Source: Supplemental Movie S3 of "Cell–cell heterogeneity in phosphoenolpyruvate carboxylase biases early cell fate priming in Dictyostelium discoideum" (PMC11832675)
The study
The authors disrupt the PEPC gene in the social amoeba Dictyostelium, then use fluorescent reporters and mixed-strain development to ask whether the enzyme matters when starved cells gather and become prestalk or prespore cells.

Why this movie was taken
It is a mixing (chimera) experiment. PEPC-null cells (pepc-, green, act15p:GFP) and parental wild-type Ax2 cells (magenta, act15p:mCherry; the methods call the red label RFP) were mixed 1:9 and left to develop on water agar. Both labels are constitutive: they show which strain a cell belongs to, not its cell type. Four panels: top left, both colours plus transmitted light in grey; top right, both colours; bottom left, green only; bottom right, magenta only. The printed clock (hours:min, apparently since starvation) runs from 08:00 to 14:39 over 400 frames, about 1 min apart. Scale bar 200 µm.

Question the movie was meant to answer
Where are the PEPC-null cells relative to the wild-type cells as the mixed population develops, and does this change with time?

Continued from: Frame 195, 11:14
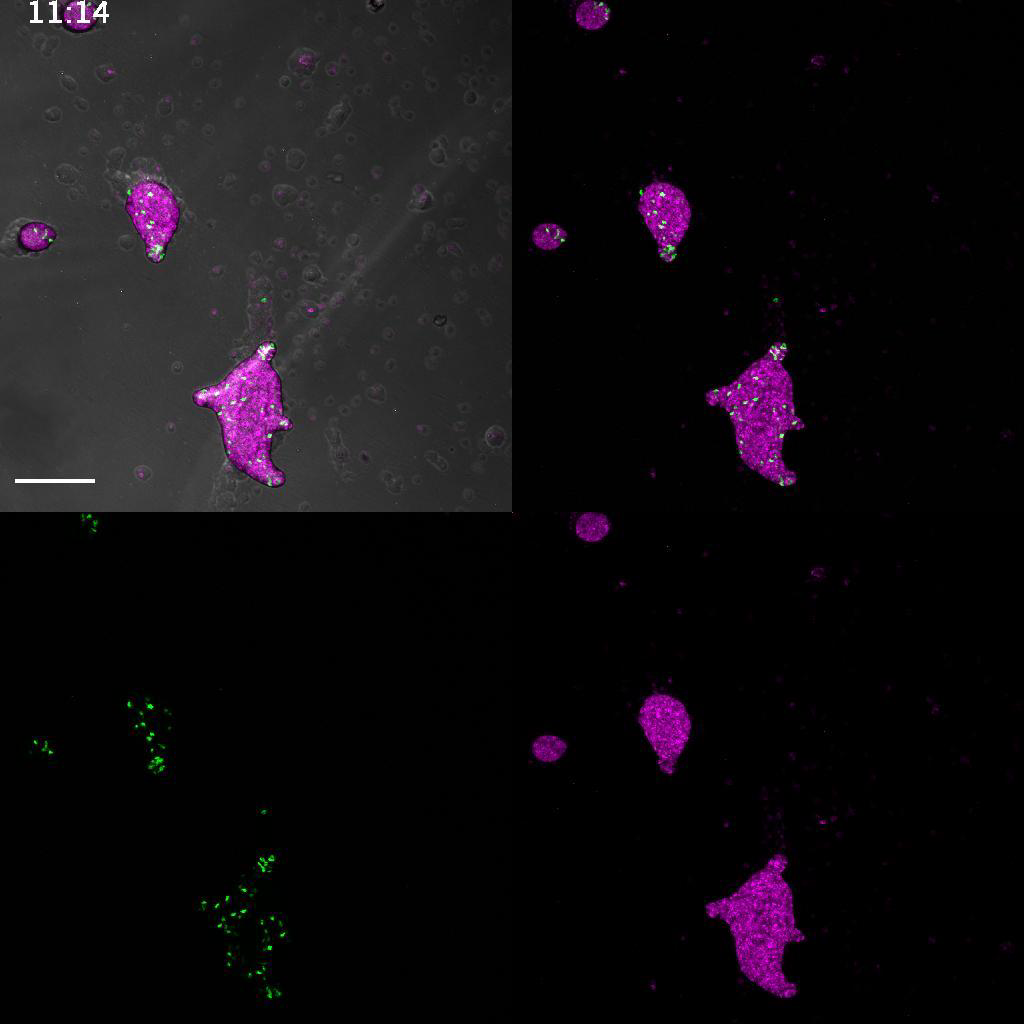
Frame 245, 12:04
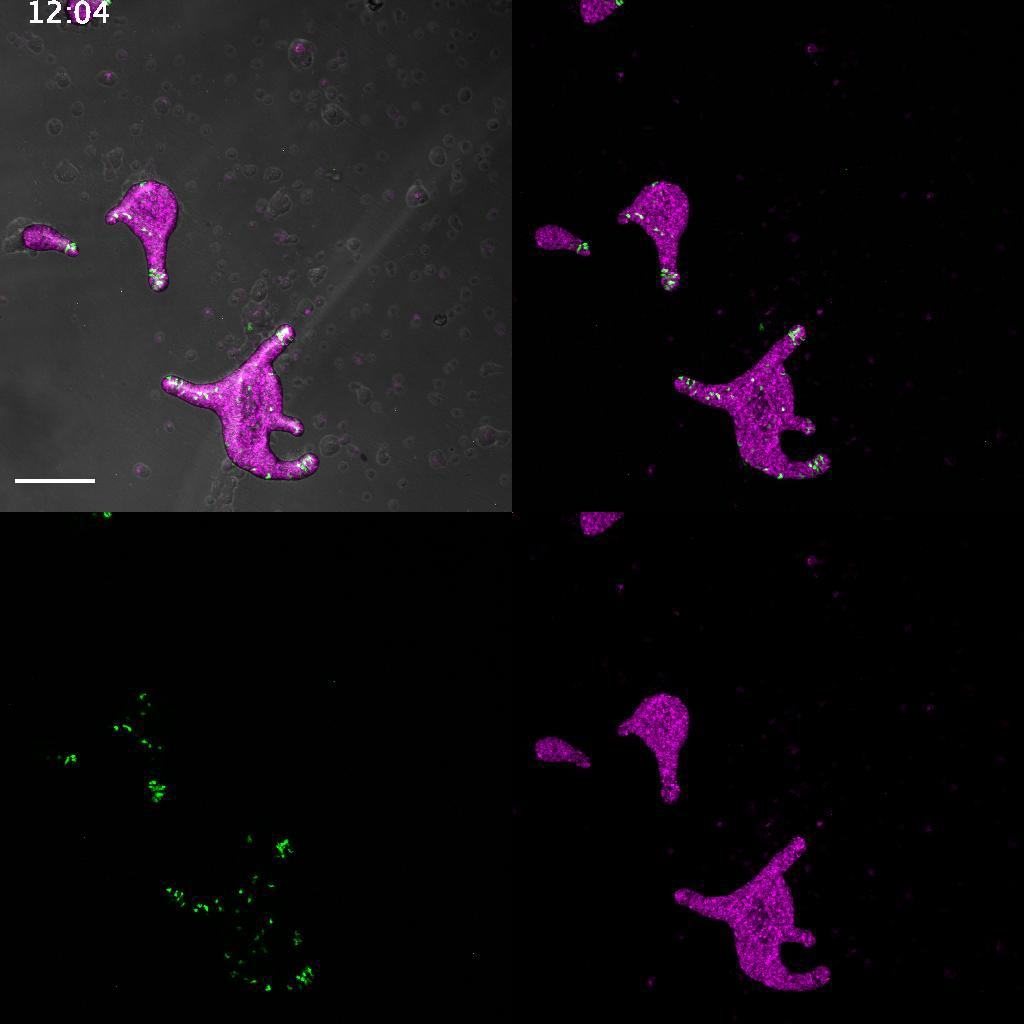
The tips are growing into fingers, and the pepc- cells keep sorting into them. In the large mound, the upper, left and lower tips each advance roughly 70–95 µm, while the right one stays short; several tips coexisting suggests that none yet suppresses the others. The left arm, which held few mutants at 11:14, now carries a row of them from its base to its end, so cells are probably moving in from the body, as prestalk cells do toward tip cAMP in other work.

The former junction's body loses most of its scattered mutants as its first tip lengthens. A second tip emerges on its flank from about 11:24, and nearby mutants move to its base. In the small neighbouring mound, mutants gather at one end as a nub forms there by about 11:26. In both these young tips the very point is Ax2, with the mutants forming a collar just behind. So mutants need not lead the outgrowth; they collect next to it, in a place that could match the rear (pstO) part of a prestalk zone (PMC2726288), though no marker shows this. The repetition makes late entry an unlikely general explanation and favours a prestalk-like bias. Some mutants remain in the bodies and at the junction's rear, and thickening mounds could hide others.

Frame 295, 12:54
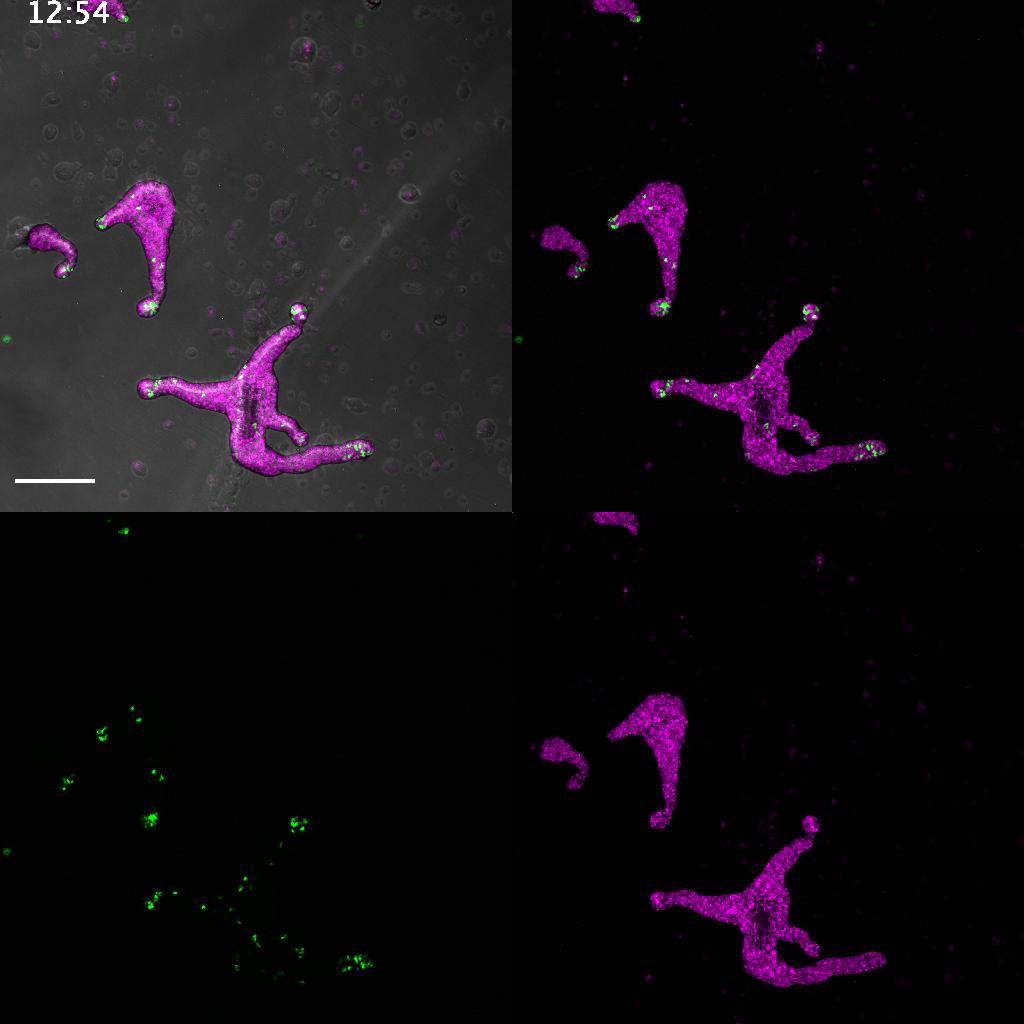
The fingers are becoming slug-like, each led by a front enriched in pepc- cells. The lower arm of the large mound advances about 140 µm in 50 min (roughly 3 µm/min), and its mutants stay within the leading 80 µm or so while the long stretch behind is almost all Ax2. In the left arm, the earlier row of mutants shortens into a cluster at the end by about 12:37. Sorting is therefore both maintained and sharpened as the fingers move, as expected of prestalk-like cells following tip signals, although stronger mutual adhesion or faster movement could also hold them there. Ax2 cells share these tips.

The former junction's second tip and the small neighbouring mound lengthen with mutants at their ends. The large body slims, probably supplying cells to its arms, and still holds some mutants, several of them dim and perhaps deep.

Two mutant-rich ends round into knobs; the upper arm's sits on a very narrow neck by 12:54. It may be pinching off, or the neck may have lifted out of focus.

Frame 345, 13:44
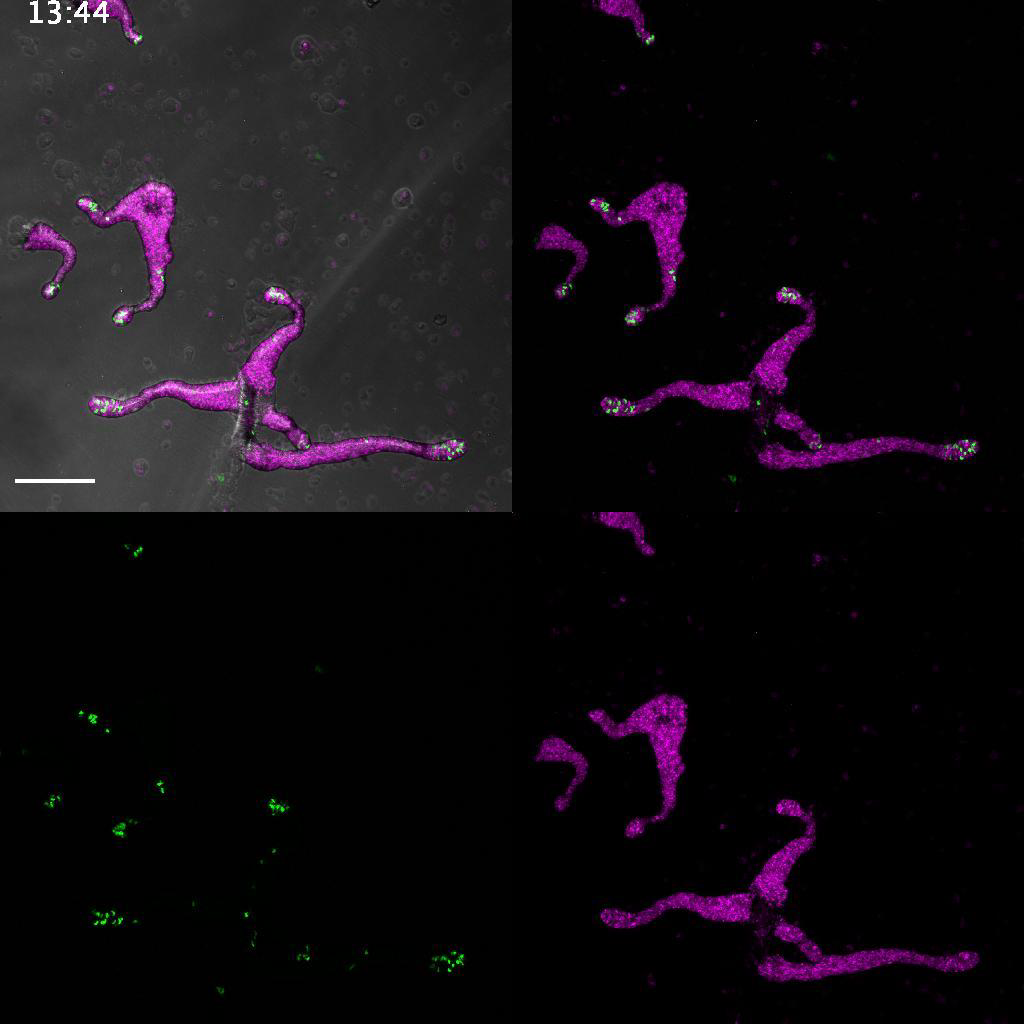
The large mound is dividing into slugs, each led by a front enriched in pepc- cells. The lower arm's tip advances about 235 µm in 50 min (nearly 5 µm/min, faster than before), while its rear draws away from the centre. The short right arm also comes loose by about 13:34, with its few mutants at its end, and that end now abuts the rear part of the lower slug. The central body loses most of its mCherry signal, leaving a dim strip that is probably residual slime sheath and a few cells, consistent with competing tips pulling the cell mass apart.

Sorting continues: a mutant trailing in the left arm closes on the leading cluster as the tip itself moves about 130 µm, and mutants in the former junction's body gather in its lengthening side tip. Across the groups, about 86% of the GFP signal now lies within 80 µm of a tip, in only about 27% of the cell area. This supports a prestalk-like response to the tip. It is not universal, since a pair in the junction's longer arm barely advances, some mutants remain in the central strip, and one dim GFP-marked cell leaves the body around 13:19. The upper arm's knob reconnects through a visible neck and keeps moving, so it was not pinching off.

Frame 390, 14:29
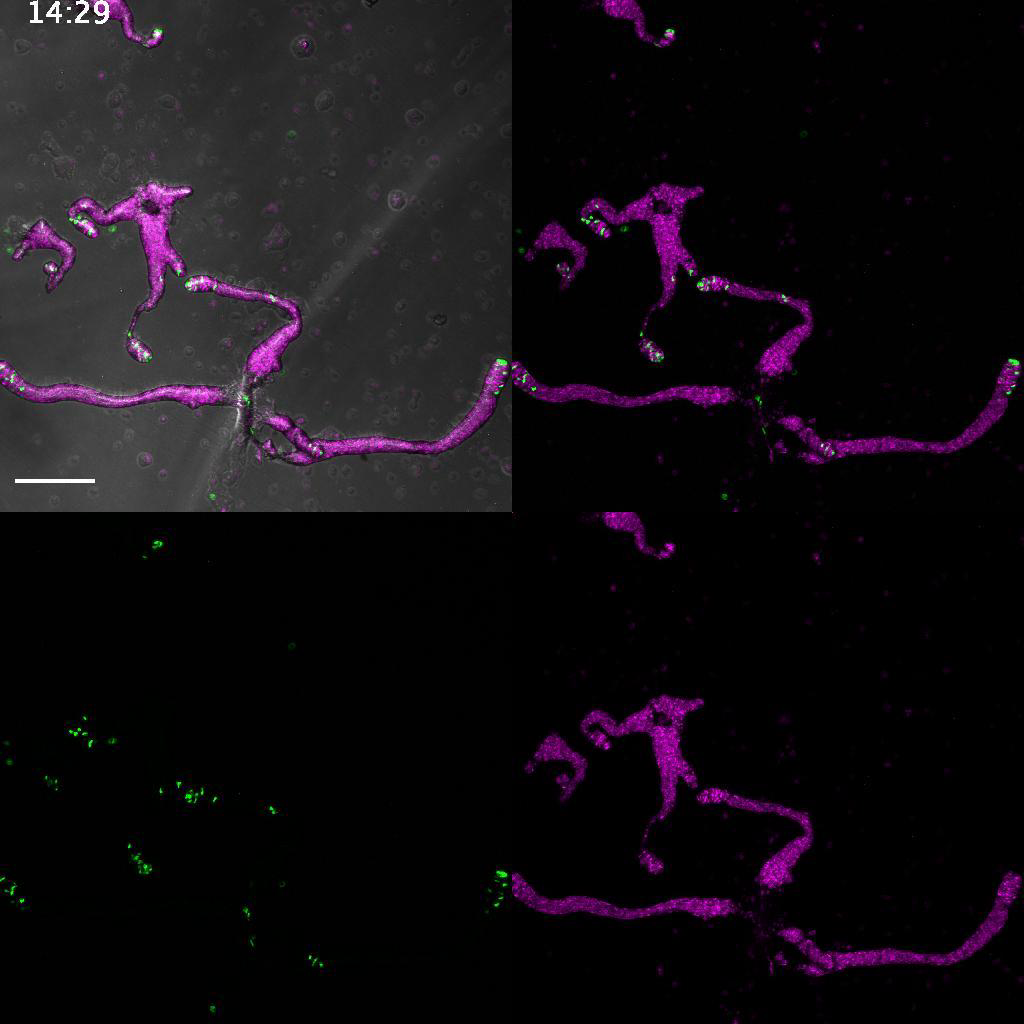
The arms now behave as migrating slugs, with pepc- cells holding the front of each as it travels and turns. Over 45 min the lower slug's tip covers about 240 µm and the upper arm's about 200 µm (4–5 µm/min), while the left arm's reaches the field edge. The lower slug's mutants stay mostly within the leading 90 µm or so of its roughly 650 µm length, some now capping the very tip. That resembles a prestalk zone, which in other work lies at the front of the slug, although the marker shows only strain. Its rear leaves small fragments behind, and the mutant-tipped right arm presses into this rear and seems to join or climb it.

The former junction starts a new side tip by about 14:06, where the mutant pair had lagged, and a mutant ends up at its point. Another protrusion there shows no mutants, so they seem not to be required for outgrowth. In the small neighbouring slug the mutants leave the old point from about 14:15 and shift to its flank, where a rounded bulge forms by 14:25. The front is therefore probably being re-formed where they go, though the old tip could instead be folding back. A few mutants remain in the central strip, so sorting is strong but incomplete.

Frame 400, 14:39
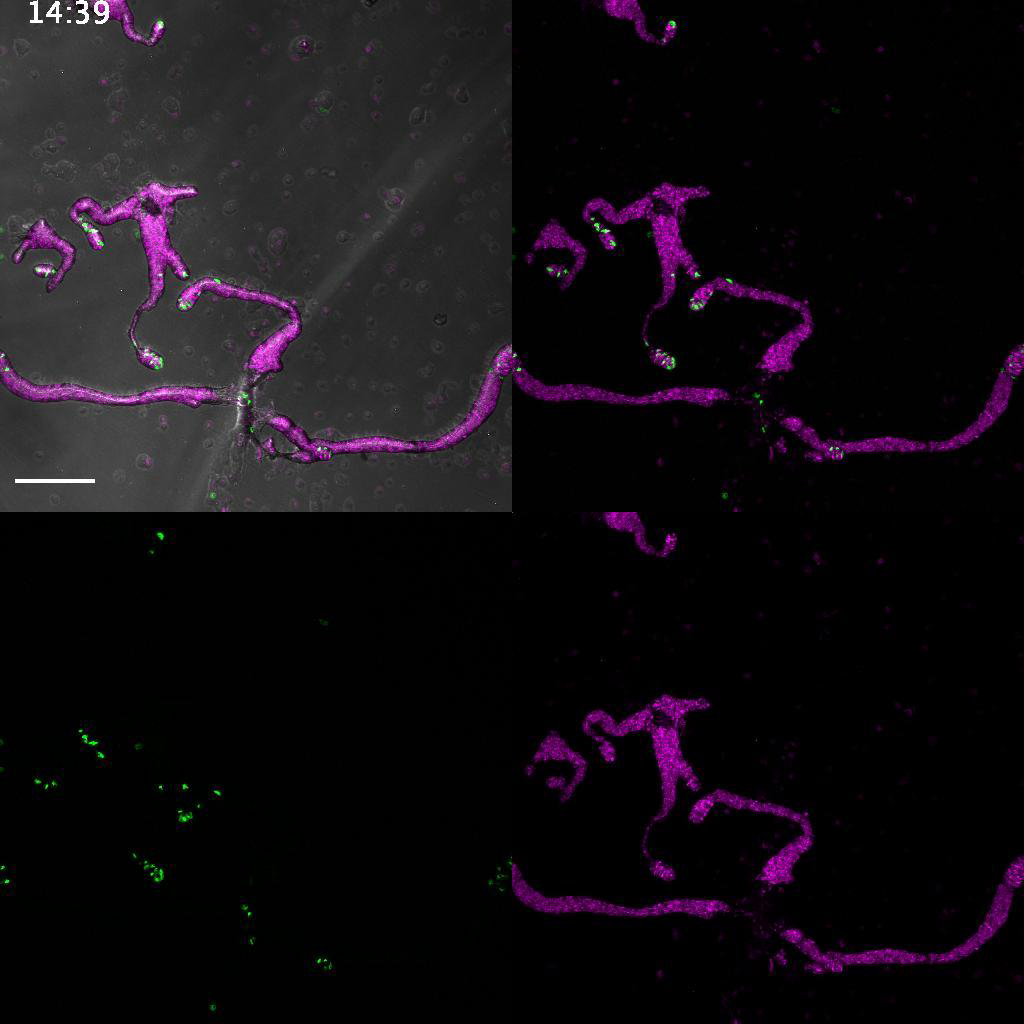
The slugs keep travelling, and pepc- cells are still moving forward into their tips. In the upper arm, a mutant that lagged well behind covers about 140 µm in 10 min (roughly 14 µm/min) while the tip gains only about 55 µm. Being carried along with the slug cannot explain that catch-up, so the mutant must be moving forward past its Ax2 neighbours, probably by chemotaxis to the tip. That tip had come within about 20 µm of the former junction's side tip and now turns away from it without fusing. The lower slug's front joins the left arm's in leaving the field, so the falling count of mutants there is not a loss of sorting.

In the small neighbouring slug the bulge becomes a new finger at a sharp angle, holding its mutants, while the old point is left with Ax2 cells only. The former junction's mutant-rich tips advance about 35–40 µm, and its mutant-free protrusion also lengthens slightly. Two mutant groups in the central strip stay put.

Overall, mutants scattered through streams and mounds end up mostly at slug fronts, suggesting that without PEPC, cells are biased toward prestalk behaviour, perhaps through altered metabolism. Confirming that needs cell-type markers in the same mix and a control mix of differently labelled Ax2 cells.

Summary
Starved amoebae build a multicellular body by streaming together, forming a mound, sorting cell types and raising a tip that leads a slug. At 08:00, pepc- cells lie scattered in streams of mostly Ax2 cells and travel inward with them, typically at 6–9 µm/min and sometimes 13–15, probably guided by cAMP and adhesion. From about 09:02 the stream network breaks. The junction becomes a separate collecting group, and by 10:24 compact masses contain mutants throughout.

Bulges appear on the large mound from about 10:35. In the former junction, mutants collect at the leading end by about 10:40, before its tip pushes out at about 10:50. The tips grow into fingers by 12:04, some with an Ax2 point and a collar of mutants just behind. By 12:54 most carry mutant-rich fronts and nearly all-Ax2 rears. The large mound then divides, and its arms become slugs moving at about 4–5 µm/min by 14:29. Mutants continue catching up with tips to 14:39, so sorting is active and maintained. In other work, cAMP waves start in the prestalk cells of the tip and are thought to guide this sorting (PMC6478855), though no such signal is visible here.

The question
The mutants' position changes clearly with time. They are intermixed with Ax2 cells in streams and early aggregates (08:00, 09:02), still spread through the mounds at 10:24, and concentrated at most slug fronts from 12:54 to 14:39. The region within 80 µm of a tip holds about 59% of the GFP signal (37% of the cell area) at 11:14, 76% (32%) at 12:54 and 86% (27%) at 13:44. Ax2 cells fill the rest and share the tips. Some mutants stay in the central strip or outside the bodies.

The movie answers the positional question clearly. It answers only partly whether PEPC loss biases cells toward prestalk fate, because both reporters mark strain. The study's companion movies fit such a bias: Ax2 slugs show strong ecmAO reporter mainly at the front and strong pspA reporter behind, whereas pepc- slugs developing alone show ecmAO extending well back and only dim pspA throughout. Brightness settings may differ between those movies. A label-swapped mix, an Ax2/Ax2 control and fate reporters within the chimera are still needed.

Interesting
First, the junction stops draining and becomes an independent group at 09:02–09:24. A new cAMP centre or falling adhesion could cause this; in other work, secreted counting factor triggers stream breakup (PMC6592521). The breakup is certain; the cause is not. Imaging a cAMP reporter such as Flamindo2, and repeating with Ax2 alone, would test it.

Second, one large mound raises four tips by 11:14 and divides by 13:44. Tip dominance may be weak, because of mound size or because mutants seed extra tips. I am confident of the division but not of a mutant role, since one junction protrusion shows no mutants and two young tips have an Ax2 point. Varying mound size and mutant fraction, including zero, would separate these.

Third, in the small neighbouring slug the mutants leave the old point from about 14:15, and by 14:39 a new finger stands where they went while the old point holds only Ax2 cells. Mutants may carry the tip's organising activity with them, or simply follow a tip that moved or folded back. The shift is clear; its cause is tentative. A cAMP reporter, three-dimensional imaging and the same view of an Ax2/Ax2 mix would help.

